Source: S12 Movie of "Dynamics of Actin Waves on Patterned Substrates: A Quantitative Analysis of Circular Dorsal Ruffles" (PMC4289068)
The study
The authors film circular dorsal ruffles (CDRs), actin-based waves on the upper surface of fibroblasts, on cells of natural shape and on cells forced into disk shapes, and measure how the wavefronts behave.

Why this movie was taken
It illustrates how wavefronts are tracked on a naturally shaped cell. It is a single-panel, label-free phase contrast view of a living fibroblast, probably NIH 3T3 X2 (the line is not stated for this movie), at 37°C, probably in serum-containing medium without added growth factor. The authors use dark (low-intensity) lines in phase contrast to locate CDR wavefronts. A line drawn over the cell is the computed active contour, not a stain; it is not visible in the first or last frame. Only one CDR's contour is drawn, although the caption says a second CDR is visible. The printed clock runs from 0.0 to 15.0 min over 300 frames, so about 3 s per frame. Scale bar 25 µm.

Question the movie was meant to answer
Can a CDR wavefront be followed by a contour, and how do its position, shape and speed change over time?

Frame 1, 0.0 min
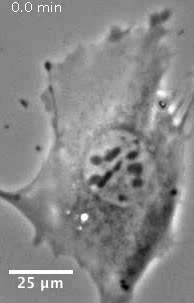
This fibroblast is spread on a rigid surface, with its actin cortex just beneath the dorsal membrane. From other work, circular dorsal ruffles form when signalling through Rac and PI3K drives Arp2/3-dependent branching of actin, which pushes the membrane up into a ridge. The ridge travels because filaments assemble at the front and disassemble behind it, so the pattern moves rather than a fixed body of actin. Such ruffles are linked to macropinocytosis, receptor uptake and cytoskeletal remodelling. The experiment asks how such a front moves and changes shape in a cell with irregular borders. Phase contrast shows optical thickness, so a dark line can mark a ruffle but does not identify actin.

The cell is now in interphase, with an intact oval nucleus containing several dense bodies, probably nucleoli and perhaps chromocentres. Granular, organelle-rich cytoplasm lies mainly on one side of it, while a broad, thin, smooth lamella extends on the other, offering open dorsal surface for a wave. Concave margins between narrow extensions suggest tension held between adhesions. No closed ruffle ring is evident yet. A short dark arc beside the nucleus and a dark band along the cell's flank could be early or partial wavefronts, or simply thicker cytoplasm; only their movement can tell.

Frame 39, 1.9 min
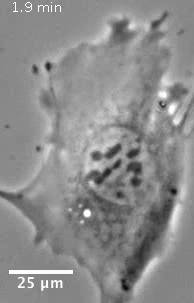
The fibroblast is putting its visible actin activity into local protrusions at its margin, and no closed dorsal ruffle has formed yet. On the distal edge of the broad lamella, one dark, irregular projection enlarges steadily to roughly 10 µm across, while its neighbour narrows into a spike. A second dark patch appears within about 0.6 min beside the phase-bright structures on the cell's flank and then grows. These are probably peripheral ruffles, with branched actin lifting the membrane where it is weakly attached, though phase contrast cannot show the filaments.

The two wavefront candidates noted earlier have not travelled: the dark arc stays at the nuclear rim, and the flank band keeps its place. Both are therefore more likely thick cytoplasm or nuclear border than moving fronts. Beside the nucleus, the phase-bright droplets, probably lipid, rearrange by a micrometre or two, and the nucleus's lower border becomes sharper, which suggests slow cytoplasmic rearrangement or a small change in thickness there.

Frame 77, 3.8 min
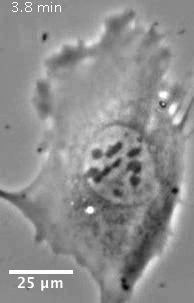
The fibroblast is extending its protrusive activity around the margin of the broad lamella, in separate patches rather than one continuous front. The small patch on the lamella's side edge lengthens from about 7 to 15 µm, replacing the thin line that ran along that concave border. From about 2.8 min, a second band thickens along the previously smooth edge between this patch and the distal projection, reaching nearly 20 µm long. The edge advances only a few micrometres, so the cell is probably building upright or thickened ruffles more than spreading; local Rac-driven, Arp2/3-dependent branching would explain this, but it is not seen directly.

The activity is also transient: the distal projection stretches sideways while the neighbouring spike shortens, and the patch beside the phase-bright structures largely fades by 3.8 min, consistent with actin turnover and ruffle collapse. The bands still hug the margin, and none has clearly travelled inward, so a closed dorsal ruffle is not yet established. The long flank band stays put, supporting thick cytoplasm.

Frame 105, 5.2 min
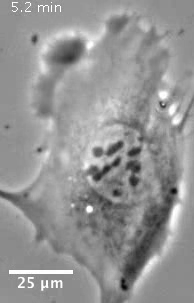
The fibroblast is concentrating its marginal activity into one thick, rounded lobe at the corner of the lamella. The band there loses its thin inward tail and contracts along its length, then darkens markedly from about 4.5 min into a compact oval roughly 15 by 10 µm. Its jagged edge and small spike merge into a smooth outline. The stronger phase contrast and halo suggest that it is growing taller more than spreading, probably as a ruffle lifts and folds back. A bleb-like swelling driven by cortical pressure could also look this smooth, and the frames cannot separate the two.

The side patch meanwhile extends toward the lobe, and by 4.7 min a paler bridge joins them into one crescent along the margin. Neighbouring protrusions are therefore merging, perhaps as actin assembly spreads sideways between them. The distal projection shrinks and rounds up, so activity is not rising everywhere. The crescent's inner border becomes smoother and creeps inward by 2-3 µm along the side and bridge, about 2 µm/min. The thickened zone is therefore broadening into the lamella, slowly, and it could precede a dorsal wavefront without yet being one.

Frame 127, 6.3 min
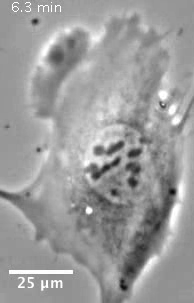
The fibroblast is flattening its thick lobe and joining it to the side patch as one marginal crescent, about 37 µm long and up to 10 µm wide. From about 5.7 min the lobe pales, while its distal outline advances only 1-2 µm. Cytoplasm piled up there is therefore probably redistributing along the crescent into a thinner sheet as the fold relaxes. This makes a spherical bleb less likely, because blebs usually shrink back toward the cell body.

Thinning is uneven: a round dark spot about 6 µm across persists, and a smaller one appears beside it by 6.3 min. These are probably remnants of folded membrane; fluid-filled macropinosomes would more often look phase-bright.

The pale bridge has widened, filling the notch between the two protrusions, and the crescent's inner border is now a smooth arc. That border moves inward another 1-2 µm along most of its length, still under 2 µm/min. The crescent is thus widening into the lamella, which suggests a slowly spreading zone of assembly or of thickened cytoplasm rather than a fast dorsal wave. The distal projection has also faded into a ragged, thin edge.

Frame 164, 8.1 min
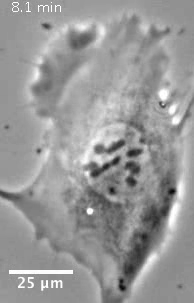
The fibroblast keeps its marginal crescent joined but moves the strongest ruffling to its two ends. The larger round spot shrinks and is gone by about 7.2 min, as expected if a membrane fold relaxed, though a shrinking vesicle is not excluded. Meanwhile a new thick patch builds at the crescent's distal end from about 6.6 min, reaching roughly 10 by 8 µm. The side end also thickens along its outer rim, while the rim between them pales. Actin assembly is probably shifting to both ends as the middle of the rim disassembles; behind it, the inner part of the crescent stays a continuous grey band.

The outer edge becomes scalloped and bears fine spikes by 7.5 min, probably filopodia or retraction fibres exposed as the edge between them pulls back. A small projection at the opposite distal corner also thickens again.

The crescent's smooth inner border keeps creeping inward, 1-2 µm in 1.8 min, or roughly 1 µm/min. Since 3.8 min it has covered 4-6 µm along its lobe and side, so it is a slow, decelerating edge rather than a standing one. That steady creep fits gradual broadening of a thick ruffling zone better than a travelling dorsal ring.

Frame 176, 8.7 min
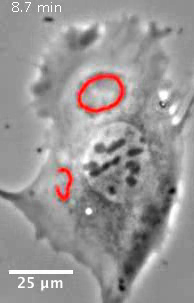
The fibroblast launches its first closed circular dorsal ruffle, on the upper surface between the marginal crescent and the nucleus. Faint dark mottling appears there at 8.2-8.3 min, and by 8.4 min a closed wavefront about 13 by 11 µm is being tracked. It expands to about 19 by 16 µm by 8.7 min, its sides moving outward at roughly 0.1-0.2 µm/s, and its angular outline becomes a smooth oval. Such coordinated outward travel fits a front of actin assembly spreading into resting cortex, although the drawn contour hides much of the ridge. In other NIH 3T3 fibroblasts the front leaves an interior depleted of cortical actin and stress fibres (PMC5481797).

The crescent's inner border is unlikely to be the precursor: the ring arises roughly 10 µm away from it. The crescent begins to pale at about the time the mottling appears, especially along its side, so ruffling there is waning; competition for shared actin or Rac activity is possible but untested.

By 8.6-8.7 min an open arc, about 13 µm long, is also tracked between the nucleus and the side margin. A small dark patch had already been lying at its end farthest from the first ring, so this is probably a second, incomplete wavefront that began before it could be outlined.

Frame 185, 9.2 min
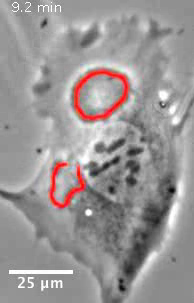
The fibroblast now carries two expanding dorsal ruffles. The first grows to about 22 by 20 µm and rounds up as its nucleus-facing side advances roughly 3 µm, against about 2 µm elsewhere. That is about 0.1 µm/s and 0.06 µm/s, so most of the front has slowed a little. A stronger bright halo around it suggests a taller or steeper ridge.

The second front briefly closes at 8.8-8.9 min, so it is a separate ruffle rather than just the arc I described. It grows to about 18 by 13 µm, fastest toward the nucleus, then opens on that side. Its flank beside the granular cytoplasm becomes indented while neighbouring parts advance. Thick, organelle-rich cytoplasm or the nuclear bulge may locally impede actin assembly, although poor phase contrast at the nuclear rim could also break the contour.

The marginal crescent keeps fading and its distal patch narrows, consistent with, but not proof of, dorsal and peripheral ruffles sharing limited actin regulators.

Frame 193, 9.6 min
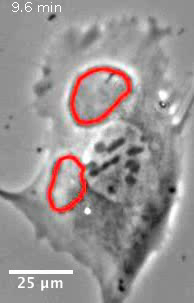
Both dorsal ruffles keep expanding, but each now stalls where it meets thicker cytoplasm near the nucleus. The first reaches about 24 by 23 µm. Its end between nucleus and side margin advances about 2.5 µm (0.1 µm/s), its margin-facing walls only about 1 µm, while the flank facing the granular cytoplasm beside the nucleus flattens and slips back by up to 1 µm. The front is therefore becoming anisotropic, probably because organelles or membrane slope there hinder actin assembly. In other NIH 3T3 fibroblasts dorsal ruffles usually turn back as they near the nucleus or the cell edge (PMC5481797), so the slip may be such a turn beginning. Inside it, a short dark streak lengthens to about 4 µm, perhaps a membrane fold left as the ridge passed.

The second front closes again and elongates to about 22 by 15 µm, mainly along the lamella's long axis, while its side against the nucleus stays put. Its indented flank opens at 9.4 min, then bows outward by several micrometres within seconds. Because dark cytoplasm now lies inside the line, this is probably the contour reattaching to another edge, so the indentation I attributed to impeded assembly may partly have been mistracking.

The distal marginal patch continues to pale.

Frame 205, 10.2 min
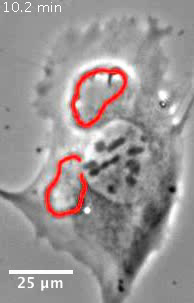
The first dorsal ruffle has turned from expansion to contraction, beginning on its nucleus-facing flank. That flank retreats about 3 µm in 0.6 min (roughly 0.08 µm/s) and becomes concave. The end between nucleus and side margin creeps outward until about 10.0 min, and the margin-facing walls stall close to the crescent's inner border, then slip back by 1 µm or less. The slight slip I called a stall was therefore probably the start of retraction. Actin assembly may be failing first beside the thick cytoplasm. A pull by actomyosin is not needed to explain the inward travel: in other fibroblasts dorsal ruffles are largely independent of myosin II (PMC3080874), and models treat contraction as an actin front running inward (PMC5481797).

By 10.0-10.2 min the outer wall also dents slightly, and bright patches strengthen along its inner face as the halo grows. The ridge is probably steepening or folding inward. The dark streak lengthens from the distal wall, so it looks more like a pleat of the ridge than a remnant left behind.

The second ruffle still advances about 1 µm at its far end, away from the first, but pinches inward 2-3 µm midway along its margin-facing side. Its gap at the nucleus from 9.9 min may be lost tracking beside dark nuclear bodies. The distal marginal patch nearly vanishes.

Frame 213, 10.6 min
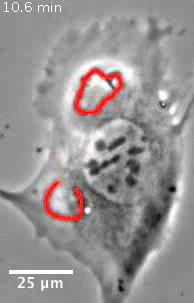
The first dorsal ruffle is closing in from several sides, while the second falls apart at its rear and keeps moving at its front. The first shrinks from about 21 × 23 to 19 × 18 µm. Its end toward the nucleus withdraws about 5 µm, mostly in a few seconds near 10.5-10.6 min. That jump probably includes the contour switching edges as the ridge weakens. The distal wall folds deeply where the dark streak was, supporting a pleat, and nearly partitions off a bright pocket about 3 µm wide. This could precede macropinosome formation, but no separation is visible.

The second ruffle breaks at the waist that had pinched inward. Its isolated end survives as a faint dark arc, then fades by 10.6 min, so its gap now looks like real ridge loss rather than only lost tracking. The far end meanwhile advances another 1.5-2 µm, about 0.07 µm/s. Actin assembly probably persists in cortex not yet crossed while the older ridge disassembles.

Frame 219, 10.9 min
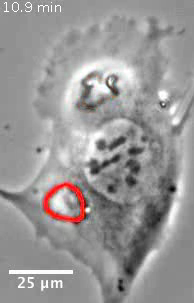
The first dorsal ruffle is still closing inward as a buckled wall, and the fibroblast is folding part of it into a small cup. The end nearest the nucleus withdraws about 1.5 µm in 0.3 min, roughly 0.1 µm/s. With the contour gone, a dark, lobed ridge about 17 by 15 µm is exposed. The ridge has therefore not dissolved; tracking probably failed because the wall is too folded. The bright pocket beside the pleat persists as a ring 3-4 µm wide, which the contour excludes from 10.8 min, but its hooked wall still joins the ridge. Membrane is probably curling toward macropinosome closure, although sealing is not shown.

The second ruffle, after losing its rear end, is outlined as a closed ring about 16 by 15 µm from 10.8 min. Its remaining wall may have reconnected across the old waist, or the contour may simply be bridging a faint stretch. Its far end advances just under 1 µm (about 0.05 µm/s), so it still expands while the first contracts: the two are out of phase within one cell.

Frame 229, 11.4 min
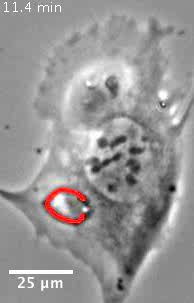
The first dorsal ruffle is collapsing in place, and the second has begun to contract. The first ruffle's lobed wall loses its sharp outline within about 0.2 min and becomes a diffuse dark patch, while the surrounding halo weakens. Branched actin is probably disassembling, so the ridge no longer stays upright and its membrane and cytoplasm settle into the surface.

The hooked cup outlasts the wall, staying sharp until 11.3 min, then blurs by 11.4 min into a grey body about 5 µm wide with no bright lumen. It may have sealed and sunk inward or simply folded flat. A separate bright spot shrinks to about 3 µm where the opposite lobe stood, so it is another possible macropinosome or trapped fluid pocket.

The second ruffle's nucleus-facing side retreats about 2 µm (0.07 µm/s) while its far end stalls, so its turnaround follows the first's by about a minute. Its contour dents, then opens beside a phase-bright granule; dark wall remains there, so this gap is probably lost tracking.

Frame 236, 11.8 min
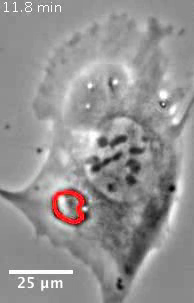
The fibroblast has nearly flattened its first dorsal ruffle, leaving three small phase-bright bodies, while the second ruffle's contraction spreads to the side facing the cell margin. The dark patch left by the first ruffle pales almost completely, as expected once branched actin disassembles and the raised membrane settles. The blurred cup shrinks to a short dark streak with a bright spot beside it from 11.6 min. Another spot, 1-2 µm wide, emerges within the fading patch and brightens, while the older one compacts to about 2 µm. The cup therefore more likely trapped fluid than simply folded flat. All three are probably macropinosomes, as other fibroblasts form fluid-filled vesicles when dorsal ruffles close (PMC5902610), though a fluid tracer would be needed to show that they sealed.

The second ruffle shortens from about 16 to 13.5 µm as its previously stalled margin-facing wall retreats nearly 3 µm (about 0.14 µm/s). The wall that turned first, on the side of its lost rear, keeps withdrawing by about 1 µm, and only the side dented around the bright granule holds still. Inward travel has therefore spread around the ring rather than switched sides. The contour recloses by 11.5 min, supporting lost tracking rather than ridge loss there.

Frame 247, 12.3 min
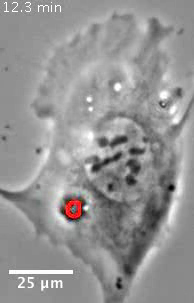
The second dorsal ruffle is closing off-centre, toward the bright granule beside the nucleus, like a cup mouth being drawn shut. Its tracked ring falls from about 13 × 14 to 7 µm across: the margin-facing side and the side of the lost rear each withdraw 4-5 µm, the granule side under 2 µm. By 12.3 min a dark wall about 10 µm wide remains outside the contour, so the line has probably slipped to the ridge's inner edge and overstates the shrinkage. The dent beside the granule flattens as the bright lumen narrows, probably as the inward-running actin front and membrane folding crowd the wall together; sealing is not shown.

Where the first ruffle was, the surface keeps flattening as its halo fades. The three phase-bright bodies persist and shift toward the nucleus, one by about 5 µm (0.17 µm/s). The cup-side body enlarges as its dark streak disappears. Their persistence and movement strengthen the macropinosome reading.

A marginal patch near the phase-bright flank structures and the crescent's side end darken again, suggesting that peripheral ruffling is resuming as the dorsal ruffles shrink.

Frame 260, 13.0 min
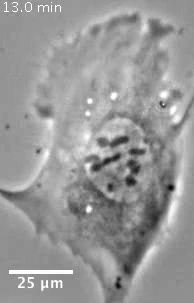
The fibroblast closes its second dorsal ruffle completely, then dismantles it within about half a minute. The narrow lumen disappears as the wall becomes a solid dark plug, roughly 8 µm wide at 12.5 min, which shrinks and pales to a faint grey trace by 13.0 min. Branched actin is probably disassembling after the wall meets itself, letting the piled-up membrane and cytoplasm settle. Granular cytoplasm shows again beside the nucleus as the halo fades. No new bright body has emerged from the plug so far. The granule at its rim, about 2 µm wide, is the droplet that has lain there since the movie began, so it is not a product of this ruffle, and fluid uptake here is unproven.

The first ruffle's three bright bodies keep drifting toward the nucleus, the largest by nearly 4 µm (about 0.1 µm/s), consistent with inward transport of macropinosomes.

Peripheral ruffling returns: from 12.8 min a band about 20 µm long thickens along the distal edge, and the neighbouring projection, which had persisted throughout, darkens further. The crescent's side end stays dark, while the patch by the flank structures fades, so recovery is local. In mouse embryo fibroblasts, lamellipodial extension also follows dorsal ruffles, after about 105 s in one line (PMC5902610). This timing fits competition or hand-over between the two, but does not prove either.

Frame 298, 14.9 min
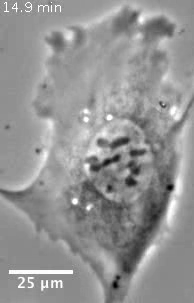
The fibroblast returns to peripheral ruffling and carries its probable macropinosomes inward, with no third dorsal ring. I called fluid uptake by the second ruffle unproven, but a new phase-bright body, 2-3 µm wide, appears at the edge of the fading plug by 13.3 min and moves about 3 µm toward the nucleus. Delayed macropinosome release is now likelier, though sealing is still unseen. The neighbouring granule shrinks and dims.

The first ruffle's largest body travels nearly 9 µm to the nuclear rim and stops there by 14.6 min, shrinking slightly. The other two follow more slowly and draw closer together without fusing. This fits dynein-driven transport and fluid loss, neither of which is directly visible.

At the margin, the distal band condenses into a thick patch about 10 µm across and advances 2-3 µm. Paired patches thicken at the opposite corner from 13.9 min, while the crescent's side end pales. Granular cytoplasm also extends beyond the nucleus into the lamella, probably as organelles re-enter after the ruffle's collapse.

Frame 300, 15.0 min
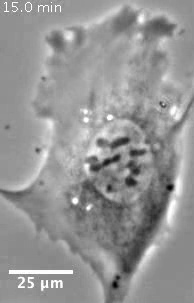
The fibroblast keeps ruffling at its margin while its probable macropinosomes stay parked beside the nucleus, and over these last 6 s or so almost nothing else changes. The thick distal patch draws its tip out by about 1 µm, consistent with continuing local actin assembly, while the paired patches at the opposite corner hold their shape. No dorsal ring is forming, so the cortex crossed by the two ruffles ends the movie quiet. It may be refractory or short of activators, but the recording is too short to tell.

The largest bright body remains at the nuclear rim and the close pair stays separate, so inward transport has paused without visible fusion. A small dark granule moves nearly 3 µm distally along the side margin. Its path there has been erratic, and similar specks wander through the medium around the cell, so it is more likely a particle drifting over the surface than transported cargo.

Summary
In fibroblasts, branched actin assembly is known to raise travelling dorsal ridges. Phase contrast here shows the ridges, not the filaments. For about 8 min this cell ruffled only at its margin, where separate protrusions merged into a crescent by 6.3 min. The crescent stayed joined to 8.1 min, its inner border creeping inward at 1-2 µm/min. A first closed dorsal ruffle appeared at about 8.4 min on the lamella between margin and nucleus, and a second beside the nucleus at about 8.7 min. Both expanded as assembly probably spread into resting cortex. The first reached about 24 by 23 µm at 9.6-9.7 min, was contracting by 10.2 min, folded inward and had collapsed by about 11.4 min. It left three phase-bright bodies, probably macropinosomes. The second lost its rear around 10.4-10.6 min, its surviving part contracted from about 11 min, closed near 12.5 min and faded by 13.0 min; another bright body appeared by 13.2 min. The bodies moved toward the nucleus as peripheral ruffling resumed, and no third ring formed by 15.0 min. Throughout, the nucleus turned slowly, by roughly 20°, and shifted a few micrometres toward the lamella.

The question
Partly. A contour follows smooth, high-contrast walls well, giving clear position and shape from 8.4 to about 10.2 min for the first ruffle and, with gaps, to 12.3 min for the second. The first front expanded at roughly 0.1-0.2 µm/s at the start and about 0.06 µm/s within half a minute. It stalled near thick perinuclear cytoplasm and near the crescent, then fronts retracted at about 0.07-0.14 µm/s, so speed varied with time and around each ring. Shape went from oval to indented (10.2 min) to a small ring closing off-centre (second ruffle, 11.8-12.3 min). Tracking failed at folds, the nuclear border and a bright granule, so some jumps are contour errors. Despite the background, two ruffles carry contours. My speeds are estimates, from one cell.

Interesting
1. The crescent was at its strongest just before the first dorsal ruffle, began to fade at about 8.2 min as the ruffle appeared, and was nearly gone by 10 min; marginal ruffling returned from about 11.7 min. The two may compete for actin, Rac or membrane, or the margin may be fed afterwards: in mouse embryo fibroblasts lamellipodia follow dorsal ruffles (PMC5902610). Confidence is low to moderate, from one cycle in which the distal edge had faded well before the ruffle and one corner projection persisted throughout. Test: image Rac and Arp2/3 reporters across many cells, and trigger dorsal ruffles optogenetically.

2. The first ruffle turned back first on its nucleus-facing flank, at about 9.5 min, while its free end advanced until 10.0 min. Its area peaked at 9.7 min, the second's at about 10.3 min, and the second's surviving front turned only at 10.9 min. Other NIH 3T3 dorsal ruffles usually reverse near the nucleus or cell edge (PMC5481797), so local thickness or cortical state may set the turning point, rather than one whole-cell signal. I am confident of the asynchrony, less of the cause. Test: map cell height while imaging actin, and displace the nucleus or organelles.

3. Bright bodies appeared where the ruffles collapsed, then moved inward; the largest stopped at the nuclear rim. This suggests macropinosome formation and transport, and fluid-filled vesicles are known to follow dorsal ruffle closure (PMC5902610). Confidence is moderate for the first ruffle, lower for the second, where one new body appeared after closure beside a droplet present from the start. Test: fluorescent dextran uptake, then nocodazole or dynein inhibition.

